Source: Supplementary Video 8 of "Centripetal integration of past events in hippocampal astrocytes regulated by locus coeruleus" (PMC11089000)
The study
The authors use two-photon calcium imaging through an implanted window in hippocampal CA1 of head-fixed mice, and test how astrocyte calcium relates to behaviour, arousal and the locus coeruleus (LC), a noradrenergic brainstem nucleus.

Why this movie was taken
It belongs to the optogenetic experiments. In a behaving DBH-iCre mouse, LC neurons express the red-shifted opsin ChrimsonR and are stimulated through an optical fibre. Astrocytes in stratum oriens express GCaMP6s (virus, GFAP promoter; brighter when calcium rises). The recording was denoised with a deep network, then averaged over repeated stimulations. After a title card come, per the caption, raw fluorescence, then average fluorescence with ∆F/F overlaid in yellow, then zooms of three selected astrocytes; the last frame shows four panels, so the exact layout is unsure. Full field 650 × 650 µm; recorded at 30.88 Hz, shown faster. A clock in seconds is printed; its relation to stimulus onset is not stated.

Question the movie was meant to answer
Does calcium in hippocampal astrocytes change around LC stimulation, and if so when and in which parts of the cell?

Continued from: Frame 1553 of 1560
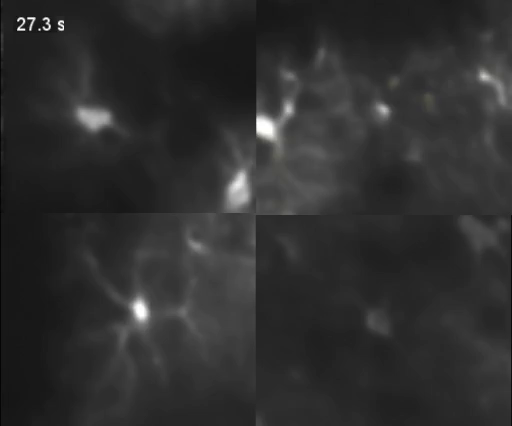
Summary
Astrocytes in CA1 stratum oriens sense signals through branched arbors and fine leaflets. In other work, noradrenaline from LC axons acts on α1-adrenoceptors, and IP3 then releases calcium from the endoplasmic reticulum. The movie shows one trial-averaged response three times: raw, with ∆F/F, and zoomed. Calcium is low before zero, the presumed stimulus onset, apart from weak signal that fades by about −8 s. It starts to rise near 1 s and marks many separate territories by 1.8 s, with no front crossing the layer, which suggests a shared signal. Hazy domains that are probably leaflets, processes and some endfeet lead, somata follow, and the average peaks near 6 s. In the star-shaped astrocyte, arms lead the soma by about 0.3–0.5 s. In the radiating astrocyte, haze and branches reach half their rise at 2.2–2.8 s, the soma's rim near 3 s and one lagging arm segment later still. Recovery runs the same way: haze falls to half by 11–12 s, the soma's rim only near 16 s, probably through calcium pumps and falling IP3. Most of the layer is near baseline by 27 s, with small residues.

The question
Largely answered. Calcium clearly changes around the presumed stimulation: it begins near 1 s, is half-risen at 2–3 s in most places, peaks near 6 s and recovers over 20–25 s (raw frames 289–569; ∆F/F frames 784–1057). A companion recording of the same field supports zero as onset: a marker appears there 1–3 s before each strong rise, at intervals of roughly 35–40 s. Haze and branches lead the soma in both resolved astrocytes (star-shaped, frames 1279–1294; radiating, frames 1285–1327), and across the field haze tends to rise before processes and bright structures. This matches cortical astrocytes during locomotion, where calcium starts in distal processes and then reaches the soma (PMC10278990). Exact latency stays uncertain, because averaging and denoising blur timing; a few somata even seem to dim just before zero. Nor does the movie show that noradrenaline acts directly on astrocytes: it has no receptor block, opsin-free light control or movement record, and the zoomed cells were selected.

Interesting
Neighbouring astrocytes respond at different times. At upper left in the zooms, processes are active by 2 s, but the adjacent bright soma passes half of its visible rise only near 3.6 s and fades last. Local noradrenaline or receptor density may differ. I am fairly sure of the timing, not the cause. Imaging a noradrenaline sensor with astrocyte calcium, trial by trial, would test this.

Several cells that are bright at rest show modest or late ∆F/F, whereas the dim star-shaped cell responds strongly. The central astrocyte does rise early, by roughly 60% in the raw image, so it is not silent. High resting calcium or buffering by abundant GCaMP could blunt and slow the response, but bright cells also reach the display limit, so my confidence is low. Plotting ∆F/F against expression, measured with a calcium-independent tag or lifetime sensor, would help.

One half of a dark patch in the lower left holds a dim astrocyte territory that brightens strongly by 4 s and loses half of that by 8 s, against 13 s for the whole field, so the patch seems to reopen early. Faster clearance, weaker buffering by little indicator, or a shorter noradrenaline exposure could each explain it. Comparing recovery with indicator level across many cells would separate them.

